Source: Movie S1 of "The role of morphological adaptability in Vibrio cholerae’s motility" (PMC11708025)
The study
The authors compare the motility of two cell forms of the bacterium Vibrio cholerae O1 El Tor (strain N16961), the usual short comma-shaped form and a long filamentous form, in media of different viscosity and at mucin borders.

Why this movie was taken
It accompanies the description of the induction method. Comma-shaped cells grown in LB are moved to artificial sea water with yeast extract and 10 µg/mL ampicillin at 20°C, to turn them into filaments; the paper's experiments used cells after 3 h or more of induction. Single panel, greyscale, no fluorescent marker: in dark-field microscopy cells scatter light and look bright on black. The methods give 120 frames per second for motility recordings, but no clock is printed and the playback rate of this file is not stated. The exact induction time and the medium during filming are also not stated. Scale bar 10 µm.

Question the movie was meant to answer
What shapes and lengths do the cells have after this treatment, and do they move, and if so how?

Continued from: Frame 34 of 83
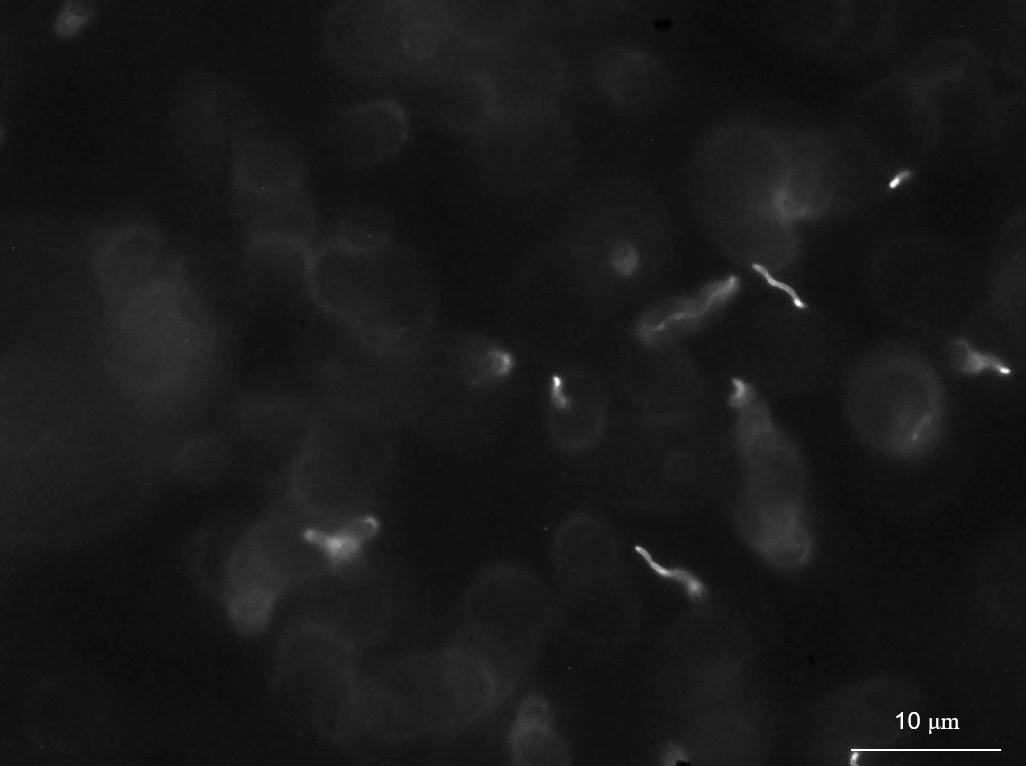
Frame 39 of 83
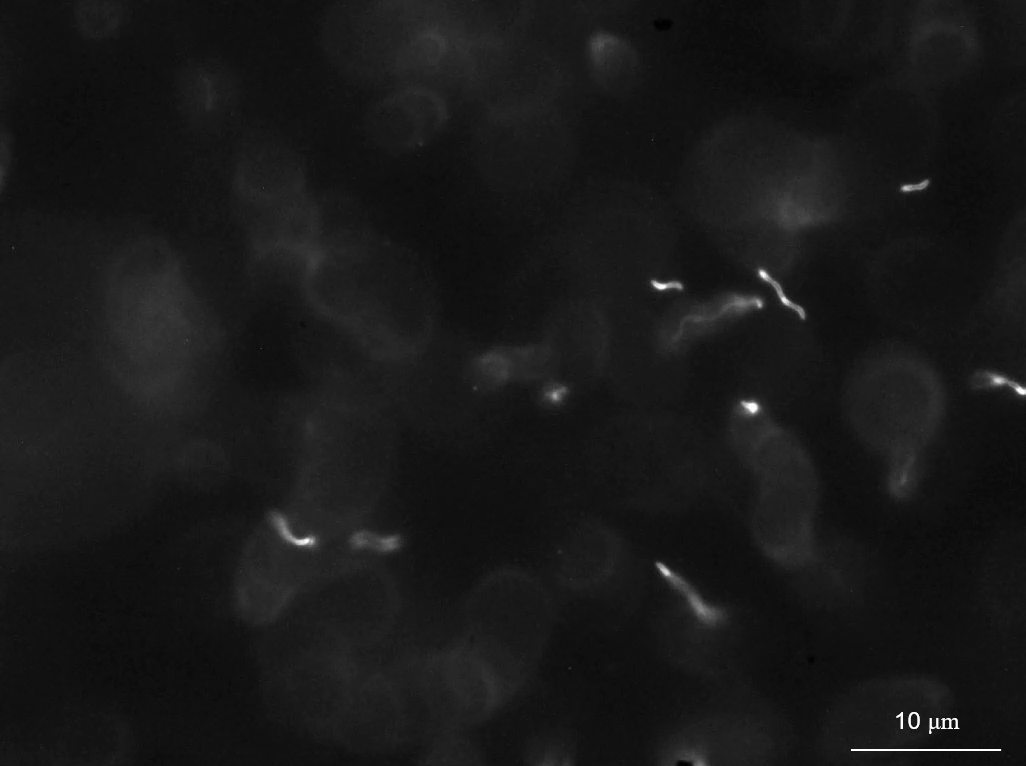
Three motile cells, one short and two elongated, reverse within a few frames of each other. The S-shaped filament above and right of centre advances another 1 µm to frame 36, then backs up about 0.7 µm along its axis. The upper-right comma, which already turned back near frame 16, advances about 2.5 µm while flipping, then moves back about 1.5 µm within two frames. The filament below centre, which had been moving up its own axis against the drift, turns at about frame 33 to 34, runs about 2 µm the other way, roughly twice as far as the lobed cell drifts in that time, and begins to back again by frame 39. Switching of the flagellar motor's rotation would explain these reversals. Their headings differ, so flow cannot, though paths curving through depth are not excluded for the comma.

The multi-bent filament and the lobed cell, lying at different angles, shift 1 to 2 µm in roughly the same direction, so local drift continues. A short comma right of centre also moves with this trend, by about 3 µm, as it enters focus.

The V-shaped body proves to be two cells of about 3 to 3.5 µm that move apart until a gap of about 2 µm separates them. Crossing swimmers are likely; the end of a division cannot be ruled out.

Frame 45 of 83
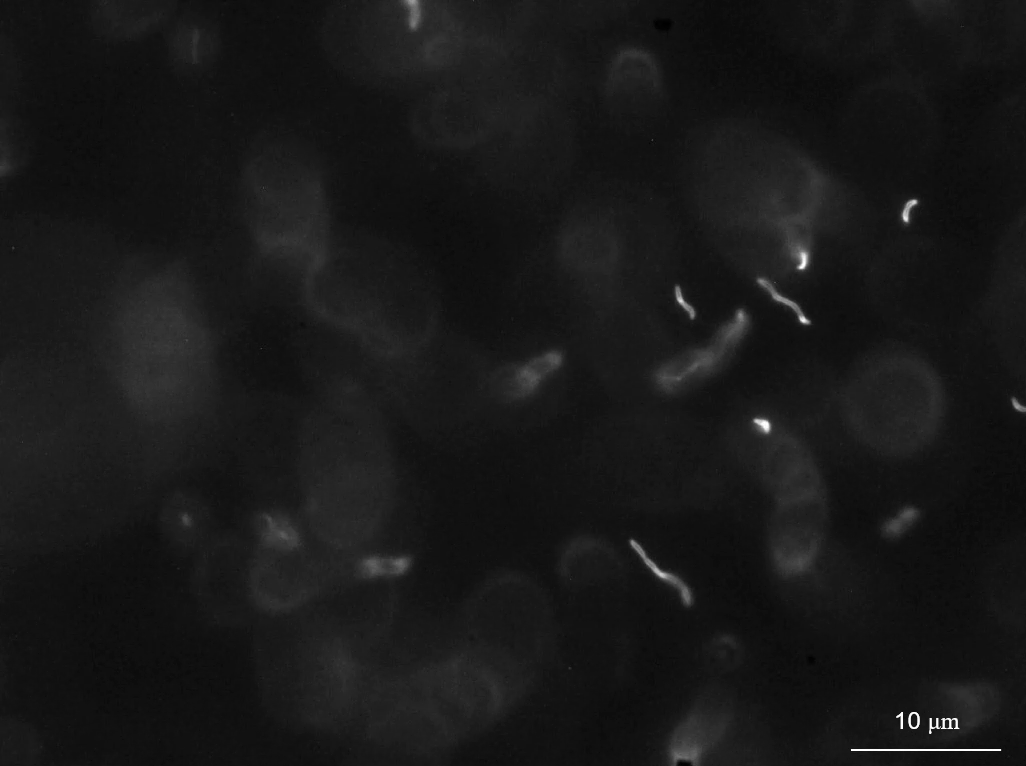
Filaments can swim in both directions along their own axis. The filament below centre, now in focus at nearly 6 µm, backs up steadily by about 2.3 µm, opposite to the lobed cell's drift of about 1.5 µm, so it is propelling itself rather than being carried. The S-shaped filament also keeps backing against the drift, by about 0.7 µm more until frame 43, then turns and runs forward about 1.2 µm in two frames. Its small net gain therefore hides a backward run and a second switch rather than weak thrust. In other work V. cholerae's backward runs are much shorter than its forward ones (PMC8478464), and this spell of about seven frames fits that. The filament's heading hardly changes as it resumes.

The upper-right comma also turns again, travelling about 2.5 µm before coming back about 1 µm while its body keeps flipping. A motor reversal or a tight looping path could do this.

Other cells swim through depth. A compact cell at lower left sharpens and blurs within about four frames with little sideways travel, probably moving nearly end-on, while a short curved cell emerges from blur above the S-shaped filament. The former V pair separates to about 4 µm as the left partner blurs, which favours independent swimmers.

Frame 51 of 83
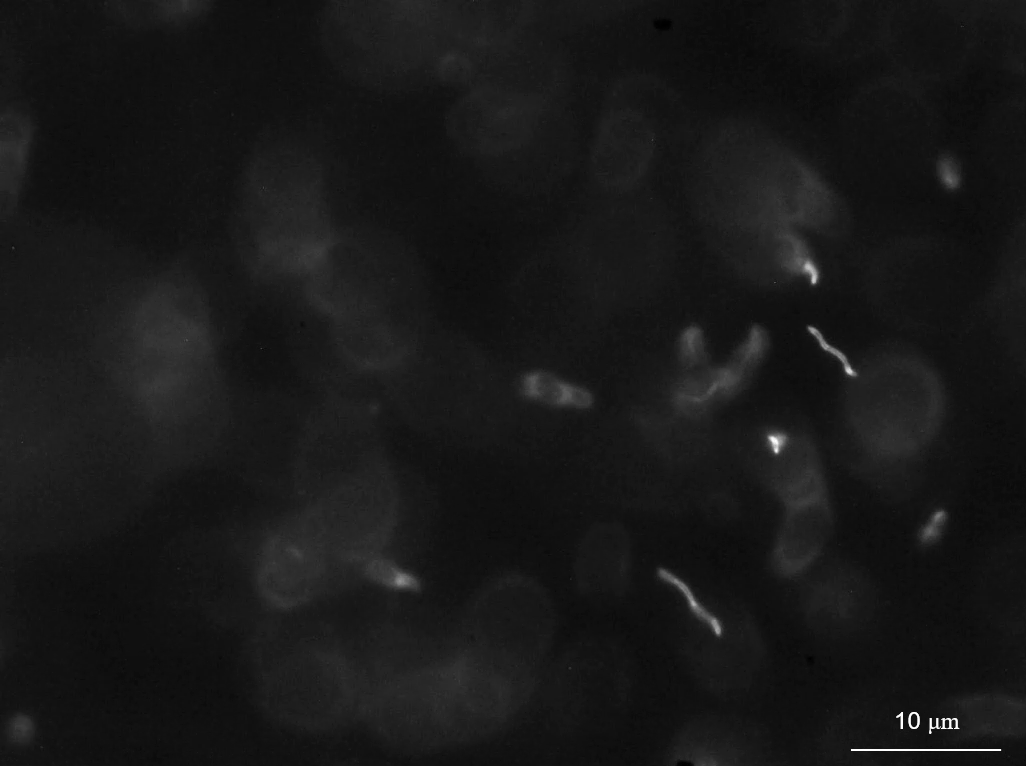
The S-shaped filament is back in a sustained forward run. It slides steadily about 4.7 µm along its axis with its bends still reshaping, near 93 µm/s at the assumed 1/120 s spacing, part of it due to drift. Its backward spell was therefore brief.

The nearly 6 µm filament below centre switches too: it backs up another 0.4 µm, turns at about frame 47 and covers about 3.2 µm the other way in four frames. The lobed cell drifts only about 0.9 µm in that time, so most of the run is self-propelled, and the body axis barely turns. The two filaments resumed this direction a few frames apart, compatible with separate motor switches.

Flow still matters. The lobed cell, the blurred long filament beside the S-shaped cell and another blurred cell left of centre all drift about 1.6 µm toward the lower right, while large defocused bodies, perhaps attached, stay put. The upper-right comma crosses the drift, travelling about 3.5 µm while flipping.

The short curved cell above the S-shaped filament proves to be the end of a roughly 4 µm body: its sharp tip drops, sweeps sideways and rises again around a blurred far end, probably precessing or pivoting. A nearby short cell flips almost in place for two frames, then moves nearly 3 µm as it leaves focus.

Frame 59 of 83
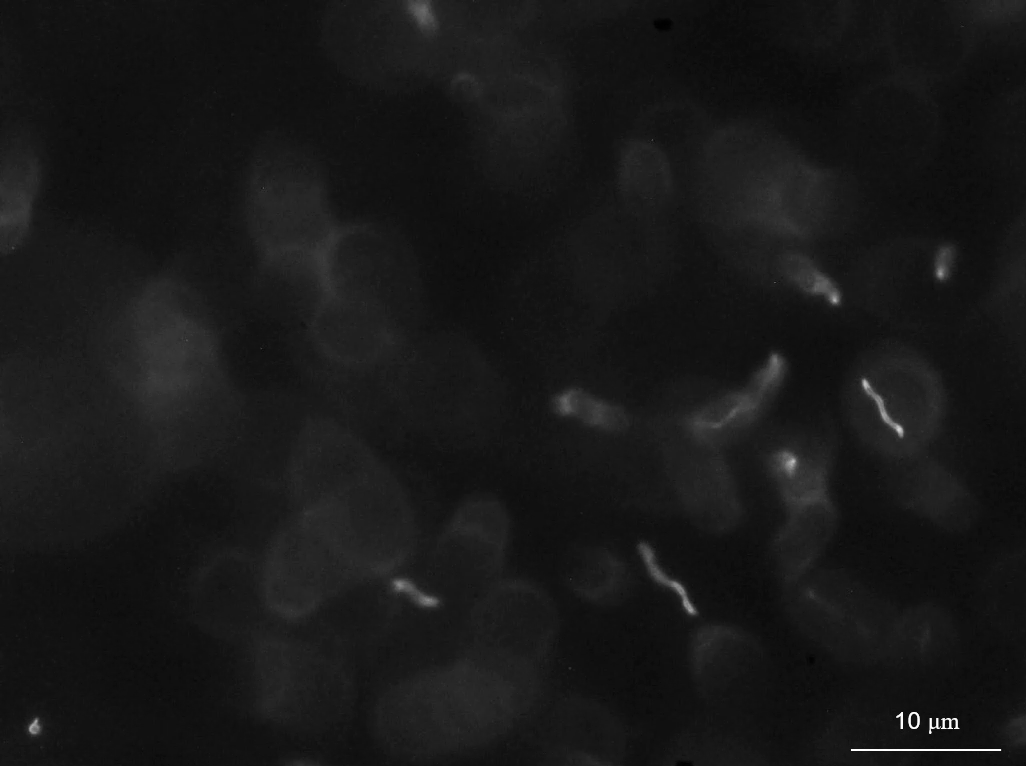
The nearly 6 µm filament below centre reverses yet again without turning around. It creeps forward until frame 53, then backs up steadily by about 2.7 µm along its own axis. The lobed cell and the blurred long filament meanwhile drift roughly 1.6 to 2 µm the opposite way, so flow cannot explain this. The most likely cause is that its flagellar motor switched rotation, from pushing to pulling or the reverse; in V. cholerae, phosphorylated CheY binds the motor and triggers such switches (PMC11940527). A flagellum at each pole, taking turns, would look the same here.

The S-shaped filament shows no reversal and covers about 5 µm tip-first, partly helped by the drift. The upper-right comma turns back once more at about frame 52 and travels about 6 µm, still flipping, so repeated reversal is not peculiar to filaments. The cell I thought might be pivoting above the S-shaped filament shifts its tip about 2.5 µm downstream while sweeping, which favours free precession over a fixed anchor. At lower left, a blurred cell sharpens into a tiny hook, probably a curved body seen nearly end-on.

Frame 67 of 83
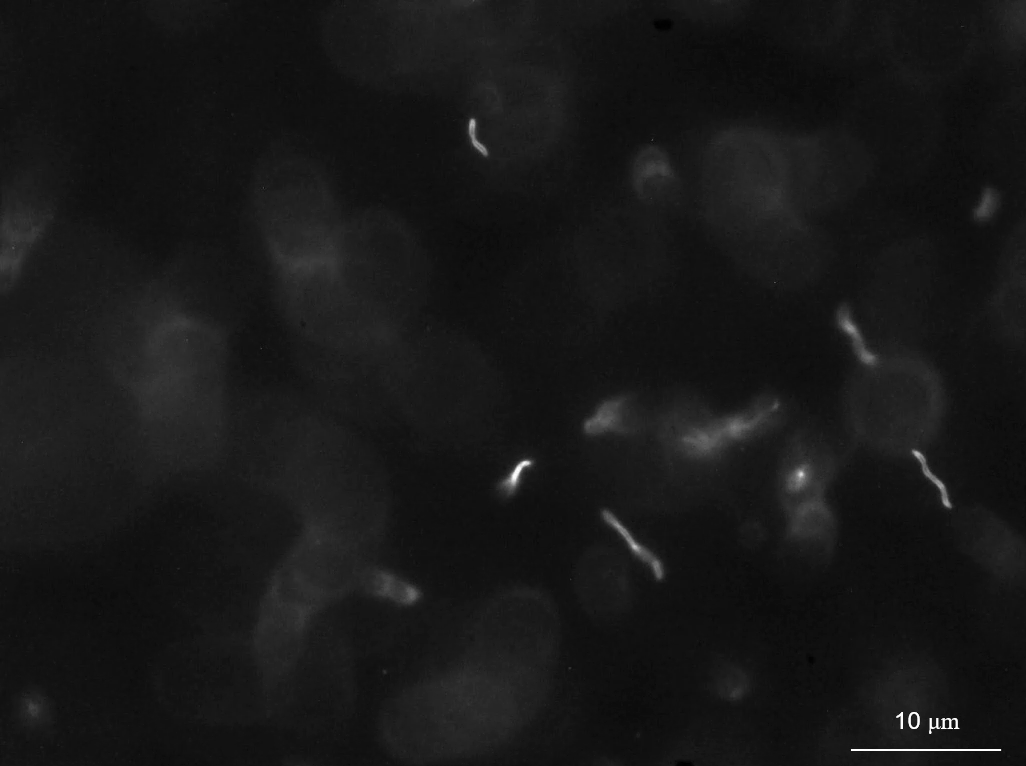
The filament below centre is in a sustained run, not a brief stutter: it backs up another 3.3 µm or so along its axis at an even pace, against the drift still carrying the lobed cell about 1.2 µm the other way. In other work, V. cholerae typically turns by about 90 degrees, a flick, when it switches from backward to forward swimming (PMC8478464). No switch occurs here, and none of this filament's earlier ones turned its axis by more than about 20 degrees.

The S-shaped filament advances nearly 6 µm. The roughly 4 µm cell behind it comes into focus, its tip sweeping sideways while gaining about 4.7 µm, well beyond drift, so it is a free, precessing swimmer. The upper-right comma turns back after frame 59 and covers about 5 µm.

A comma of about 2.5 µm entering at the top is fastest, at about 9 µm. That would be near 135 µm/s at 1/120 s spacing, above the 94 µm/s average measured elsewhere for V. cholerae (PMC8478464), so drift may help or the assumed spacing may be wrong. At centre, a short curved cell sharpens out of blur, probably swimming obliquely into focus.

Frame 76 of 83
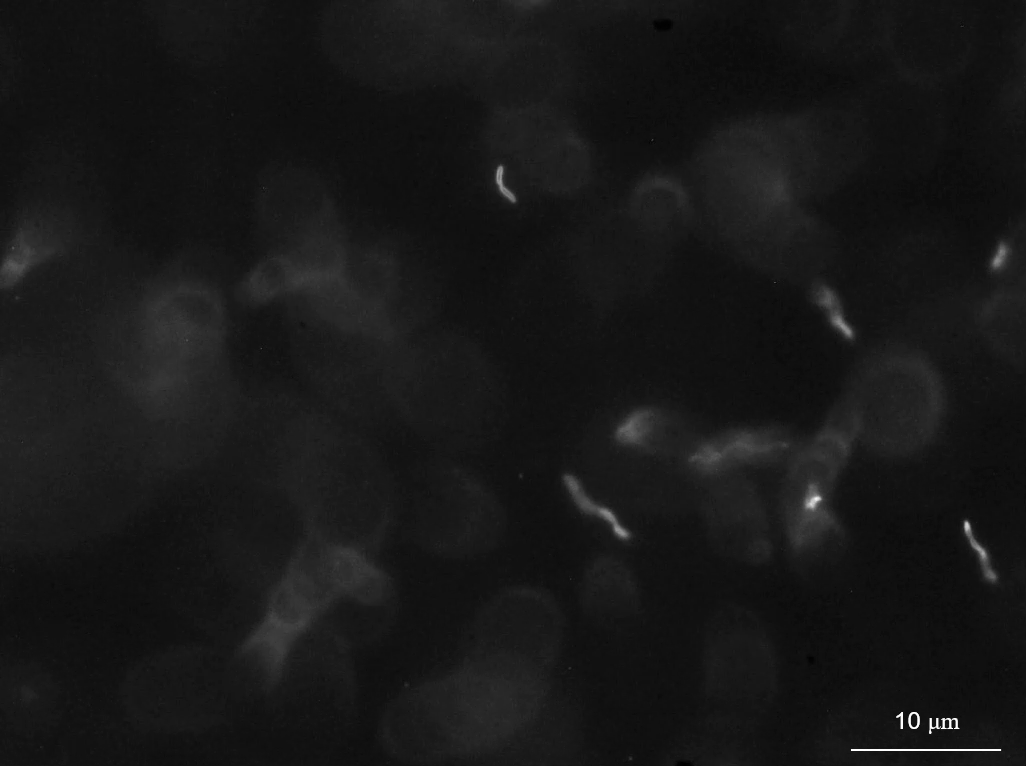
Reversals continue in cells both long and short. The roughly 4 µm cell behind the S-shaped filament stops advancing at about frame 68 and backs up about 2 µm along its axis, against a drift that carries the lobed cell and blurred long filament about 1.8 µm toward the lower right. The short comma at the top also turns at about frame 68, backs about 1.5 µm in three frames, pauses, then resumes, reaching over 1 µm per frame with its body axis little changed, so no obvious flick accompanies this return even in a short cell. A compact cell to its right sharpens, then blurs while retracing its path, probably another reversal through depth. Brief changes of motor rotation would explain these.

The filament below centre sustains its backward run, covering about 3.6 µm at the same pace, while the S-shaped filament still advances nearly 6 µm. The near-simultaneous reversals therefore look more like independent switching than one shared response. The curved centre cell collapses to a spot and blurs as it travels, probably leaving the focal plane.

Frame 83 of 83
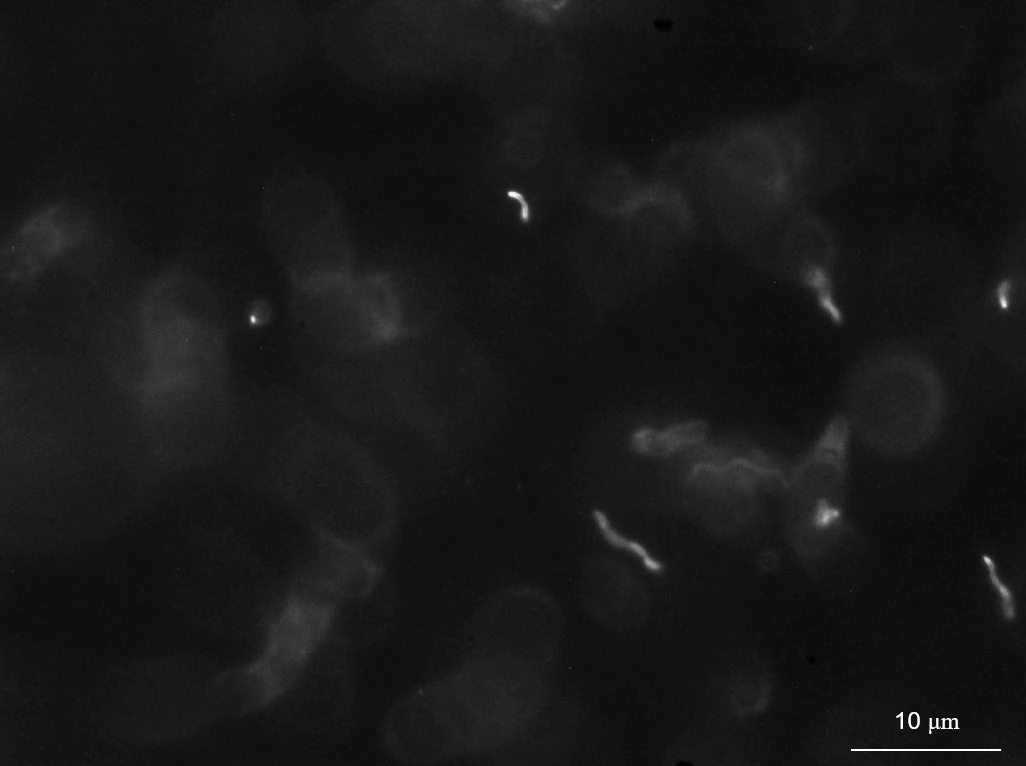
The filament below centre ends its long backward run and swims forward again near frame 77, the latest of several turning points, as repeated motor switching would produce. It covers about 3 µm toward the lower right in four frames; the drift seen in the lobed cell accounts for only about 1 µm of that. Its heading barely turns, so no flick is visible. The drag of a 6 µm body might resist one, but the short top comma also resumed its course without a visible flick, so length need not be the reason.

That comma advances about 2.8 µm, then retreats about 1.1 µm. The cell behind the S-shaped filament backs up roughly 1.6 µm more, while the S-shaped filament itself slows, with a backstep of about 0.4 µm between frames 78 and 79.

The blurred long filament sharpens into evenly repeated waves, further supporting helical growth over isolated division kinks. At left, a blurred cell becomes a spot, probably nearly end-on.

The last two frames are the same, even for drifting cells, so the final image is held; motility has not stopped.

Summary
Ampicillin-treated V. cholerae grew into a mixed population whose longer cells keep working propulsion and keep reversing. Rigid, curved bodies roll and wobble as they advance, probably counter-rotating against unseen flagella. Real times are uncertain: at 120 frames per second the movie lasts about 0.7 s, with the first three and last two frames holding still images. By frame 8, short and filamentous cells swim in opposing directions. A 4 µm filament above centre, later sharp as the 4.4 µm S-shaped filament, can be followed throughout: it advances, backs up at about frames 14–18, advances again, backs up at 36–43, then runs forward for most of the rest. A nearly 6 µm filament below centre changes direction at about frames 33, 38, 47, 53 and 77. Short cells do the same from about frame 16; one upper-right comma shuttles back and forth repeatedly. Weak drift toward the lower right is present from early on, and a focus shift at about frames 23–25 changes which layer is seen. The roughly 10 µm zigzag cell mostly turns in place before it blurs.

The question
The movie answers this partly. Shapes and minimum lengths are clear: commas and rods of about 2–3 µm remain beside wavy or S-shaped filaments of 4–6 µm and a few of 8–10 µm (frames 1, 19, 51, 83). Elongated cells do move. The S-shaped filament slides along its axis at about 0.7–0.8 µm per frame (29–36, 45–76), of which drift may supply about 0.2, and the nearly 6 µm filament moves both ways, including against drift (39–81). Cells near 8–10 µm show no unambiguous self-propulsion here, but in the paper's Movie S2 a filament of about 8.4 µm swims about 31 µm along its axis in about 48 frames, its waves reshaping as it goes. Absolute speeds, flagellar number and any length penalty remain unresolved, because timing is unconfirmed, paths cross depth, and no untreated cells are shown.

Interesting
First, both filaments reversed repeatedly with their headings almost unchanged. V. cholerae usually flicks by about 90 degrees when it switches back to forward swimming (PMC8478464). A long body may resist the flick, but the short comma at the top also backed up and resumed without one (68–79), so length may not be the reason. I am confident of the reversals, but not of the cause. Labelling the flagellar sheath while tracking many cells in 3D would distinguish motor switching from alternating flagella at both poles and relate flicks to length.

Second, one long filament shows evenly repeated waves (frames 29 and 83), suggesting that curvature continues along the growing wall. In other work, the periplasmic protein CrvA determines the curvature of V. cholerae (PMC7695739). I am moderately confident of a helix. Filaments lacking crvA should be straighter, and FtsZ and wall labels would reveal stalled division sites.

Third, a roughly 4 µm wavy filament left of centre repeats its appearance about every three frames (15–19), near 40 turns per second at the assumed rate. A rolling helical body might add thrust, but sparse sampling makes this tentative. Faster recording of helical and straight filaments of equal length would test it.

